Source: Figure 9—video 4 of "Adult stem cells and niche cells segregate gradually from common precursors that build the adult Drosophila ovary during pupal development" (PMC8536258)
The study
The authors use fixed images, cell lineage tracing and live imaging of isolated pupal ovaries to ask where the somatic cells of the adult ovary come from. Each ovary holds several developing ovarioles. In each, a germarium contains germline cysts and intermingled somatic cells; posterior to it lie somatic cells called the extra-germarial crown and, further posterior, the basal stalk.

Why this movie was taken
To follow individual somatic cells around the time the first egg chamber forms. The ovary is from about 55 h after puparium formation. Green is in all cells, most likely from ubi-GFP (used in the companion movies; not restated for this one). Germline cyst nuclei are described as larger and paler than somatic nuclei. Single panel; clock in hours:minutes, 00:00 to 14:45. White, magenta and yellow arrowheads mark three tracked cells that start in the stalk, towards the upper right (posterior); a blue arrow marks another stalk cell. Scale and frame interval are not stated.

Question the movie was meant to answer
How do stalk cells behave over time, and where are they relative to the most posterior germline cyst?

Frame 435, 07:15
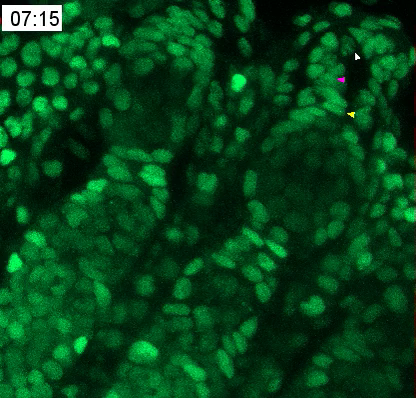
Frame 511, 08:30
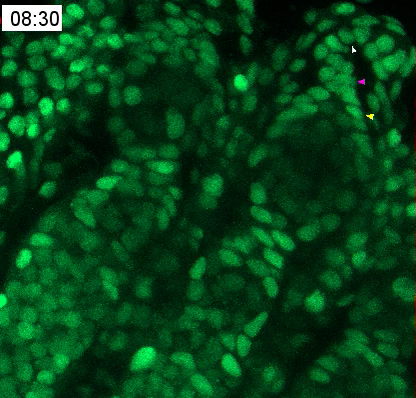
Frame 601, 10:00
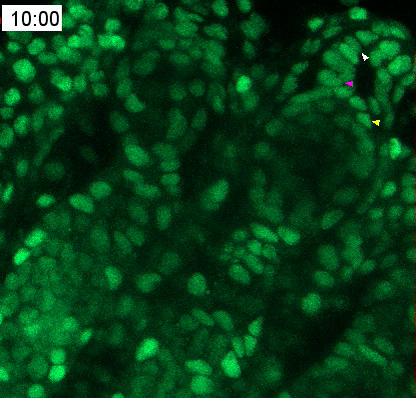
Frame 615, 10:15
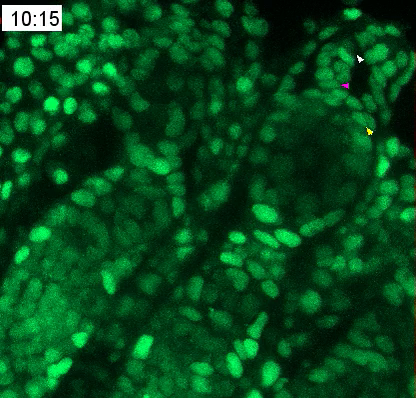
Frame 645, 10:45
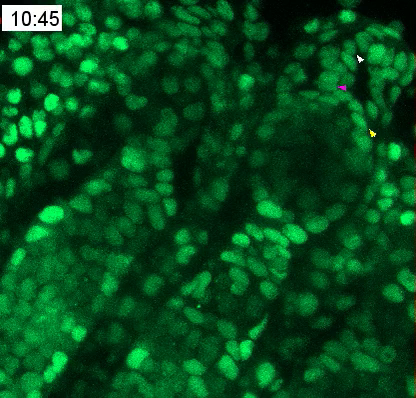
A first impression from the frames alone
The somatic bridge between cysts appears to become the cap of the second cyst. The notes treat the bridge (06:45-08:30) and the later arch (12:15-14:45) separately. Across the sheets they lie at the same site in the same ovariole. Flattened nuclei several rows deep span the constriction at 07:15-08:30. They are looser at 09:30-10:45. From about 11:45 a mostly single file of evenly spaced nuclei runs down each flank of the next germline region, meeting at an apex by 12:45. If these are the same cells, the structure behaved as a reservoir that spread over the second cyst (a secondary crown), not as an interfollicular stalk. The same logic would then repeat chamber by chamber. Site continuity is seen; cell identity and spreading are inferred, and the section shifted meanwhile.

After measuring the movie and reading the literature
A cell cap between fly egg cysts
In a developing fly ovary, cells lying between the first departing egg cyst and the next one look like the cap on the second cyst that the authors already describe, but this single optical section cannot show that the bridging cells spread to make it.

The deciding test, following bridge nuclei in 3D to the arch, cannot be run: the movie gives one plane per time point, and 2D linking carries only 1 of 55 detections at 12:45 back to 07:45. Whether the bridge cells spread is untested.

When the first germline cyst leaves a pupal Drosophila germarium, somatic cells remain between it and the next cyst. The first reader proposed that in one untracked ovariole these cells spread to cap the second cyst, and that this repeats for each chamber.

Both appearances are there, in that one ovariole. Several rows of flattened nuclei cross the neck at 07:15-08:30; from about 12:15 a mostly single-file arch lies at about the same site. The left side of the arch is older than the bridge: left-edge nuclei are detected at 8 of 9 time points from 05:00 to 07:00 at every threshold tried. The right side is undecided: 9, 9 or 4 of 9 depending on threshold. Counts point both ways. Right-flank nuclei rise in one method (3.1 to 4.2) and at the strictest threshold of another (1.3 to 2.1), but fall at the middle threshold (2.9 to 1.9); the left falls in all three. So a real spread on the right flank is not excluded.

Between 10:45 and 12:15 an outer column and a paler inner row on that flank give way to one file. The pattern match drops to 0.59-0.60 at 10:15-10:30 against a median of 0.77, with a brightness step. A changed section is my inference; merging or replacement would look similar.

The other ovariole in the movie shows no clear arch. The companion live movies show one independent ovary, where the link narrows and spreading is not seen (0 of 3).

The biology is in the source paper. It names a secondary extra-germarial crown, 20 cells in one 56 h sample, beside TJ-negative stalk cells. Four cells tracked by the authors in the 48 h ovary end in the gap or at the germarium's posterior edge; two others end on the budded cyst. At 60 h crown cells move a short way around the second budding cyst. The authors infer that the crown partly coats the second cyst, but that third and later chambers bud as in adults, from intermingled cells; that goes against the proposed repetition. A later paper from the group restates the two sources. The figure for this movie does not describe the neighbouring ovariole.

Verdict: probably secondary crown with stalk cells (0.75); late conversion of bridge to cap unproved; no new claim left.

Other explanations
(a) Bridge cells spread over cyst 2 (first reader). For: same site; right-flank counts rise (strictest threshold); in Fig. 9 supp. 5 crown cells move a short way anteriorly around the second budding cyst. Against: left file precedes the bridge (8 of 9); identity lost (1 of 55 linked to 07:45). About 0.25 as the main cause of the change in this ovariole; untested.
(b) Pure interfollicular stalk, arch unrelated. For: TJ-negative stalk cells lie in this gap; the link narrows to a few cells in the 48 h ovary. Against: a secondary crown lies in the same gap. About 0.1; crown plus stalk together is more likely.
(c) Arch partly from intermingled or deeper cells now in plane. For: paler inner row on the right flank; the paper says 'perhaps also some posterior ICs' for the second chamber. Against: left file present nearly throughout. About 0.35 as a contribution on the right.
(d) Division filling the flank: reported in the paper for secondary crown and stalk; not scored by me. Cannot tell.
Rivals overlap, so these do not sum to 1.

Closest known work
Nearest: PMC8536258, the source (opened): same structure and proposed role; it does not describe this neighbouring ovariole, so only this unmeasured extra view is left, and no new claim. PMC13291918 (opened, passages): restates that some EGC/basal stalk cells collect anterior to the terminal chamber, destined for the penultimate one, while more anterior chambers draw on germarial precursors. PMC13535104 (opened, passages): clone study; follicle cell patches on the oldest follicle may come from basal stalk. PMC6918751 (opened, passages): inter-cyst stalk starts as a two-cell-wide column and intercalates to one row, relevant to rival (b). Others were seen only in searches.

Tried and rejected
2D linking: too many breaks for identity. Pattern correlation over hours: also decays in the tracked egg chamber, where one-step matches fall to 0.47, so low values are not specific; only the 10:15-10:30 dip with the brightness step is used, and modestly. My earlier statement that counts show no net transfer to the flanks is withdrawn: left and right flanks behave differently and results depend on threshold. Second ovariole in this movie: neck nuclei stay stacked, with fragmented-looking spots from about 10:00 and no clear arch; does not confirm the finding (0 of 1).

